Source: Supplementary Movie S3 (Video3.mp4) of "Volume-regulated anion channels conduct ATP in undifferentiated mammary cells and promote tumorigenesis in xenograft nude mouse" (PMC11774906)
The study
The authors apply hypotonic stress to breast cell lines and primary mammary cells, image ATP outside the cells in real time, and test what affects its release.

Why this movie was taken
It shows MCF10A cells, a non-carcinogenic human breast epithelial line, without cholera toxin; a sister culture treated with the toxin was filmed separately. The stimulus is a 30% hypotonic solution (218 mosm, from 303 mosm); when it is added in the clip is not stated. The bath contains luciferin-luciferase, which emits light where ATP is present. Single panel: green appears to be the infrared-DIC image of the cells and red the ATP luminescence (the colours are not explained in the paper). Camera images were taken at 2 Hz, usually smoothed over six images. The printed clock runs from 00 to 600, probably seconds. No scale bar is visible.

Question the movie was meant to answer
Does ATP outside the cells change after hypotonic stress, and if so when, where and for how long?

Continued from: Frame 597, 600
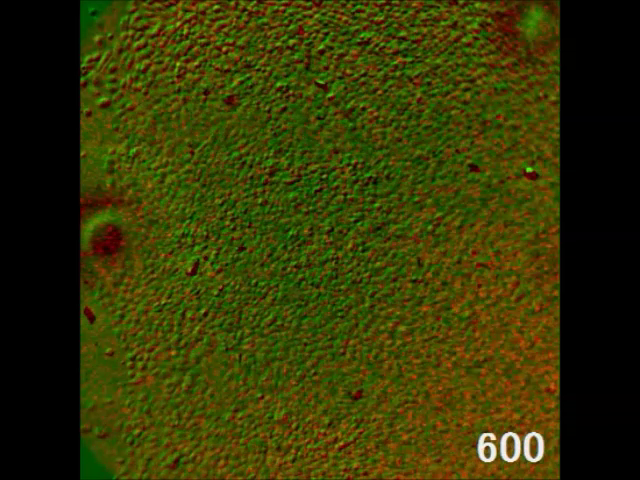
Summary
MCF10A cells hold millimolar ATP inside, while surface nucleotidases usually keep outside ATP low. Hypotonic swelling can open ATP-permeable channels or drive exocytosis, and released ATP can signal through P2 receptors. Bath luciferase reports the balance between release and removal.

At clock 00 the sheet gives only background luminescence. Loose particles move through the bath from about 30 to 66, probably as the solution is exchanged. A haze starts at about 80, climbs fastest near 177, slows after about 225 and peaks over the field at about 310. It then declines to roughly three-fifths of the peak at 600. Mid-sheet stops rising near 265 and falls from about 285, while the far interior and crowded upper sheet hold until about 350. The signal is broad, without a travelling wave or local bursts, and no cells visibly lyse. This fits release from many living cells that later tapers, while ATP spreads, is degraded and is diluted. In MCF10A cells, knocking down the VRAC subunit LRRC8A suppresses this slow, diffuse pattern [PMC8401269], so VRAC is the likeliest route. The movie itself does not show the route, the degree of swelling or any volume recovery, and ageing luciferase could contribute to the decline.

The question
Largely answered. ATP outside the cells clearly increases, beginning at about 80 and outlasting the movie. It covers the sheet, is strongest in mid-sheet once uneven camera sensitivity is allowed for, weaker in the crowded upper sheet and weakest over the cell-poor strip. By 600 it is nearly even.

If the particle movement marks the exchange, ATP appears about 50 clock units after it starts, but the stimulus is not labelled. Without a control addition, the movie alone cannot prove that osmotic stress was the cause. Individual releasing cells are not resolved.

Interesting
1. The far interior looks brightest and longest-lasting, but this is probably camera shading: the toxin-treated sister movie ends with nearly the same bright and dim areas over different cells. Allowing for that, mid-sheet reached about 1.5 times the far interior and 1.7 times the upper sheet near 263. I am fairly sure of the shading, less of the exact ratios. Imaging a uniform ATP solution would settle it.

2. ATP evens out. Mid-sheet falls from about 285 while the strip, with few cells, gains until about 315 and holds to about 415. Uniform luciferase ageing cannot do this. Sideways spreading is likely, but earlier closure of release in mid-sheet could add to it. Late channel block, nucleotidase inhibitors and a dye tracking the bath would separate these.

3. The crowded upper cells respond with a little over half the mid-sheet ATP through 247. Tight packing may limit stretch, or the solution may reach them unevenly. The difference is fairly certain, its cause is not. Plating at graded densities would test it.

4. Toxin-treated cells release ATP in discrete bright spots that spread and fade, whereas these cells glow diffusely. The same assay shows both, so the missing bursts here are probably real.

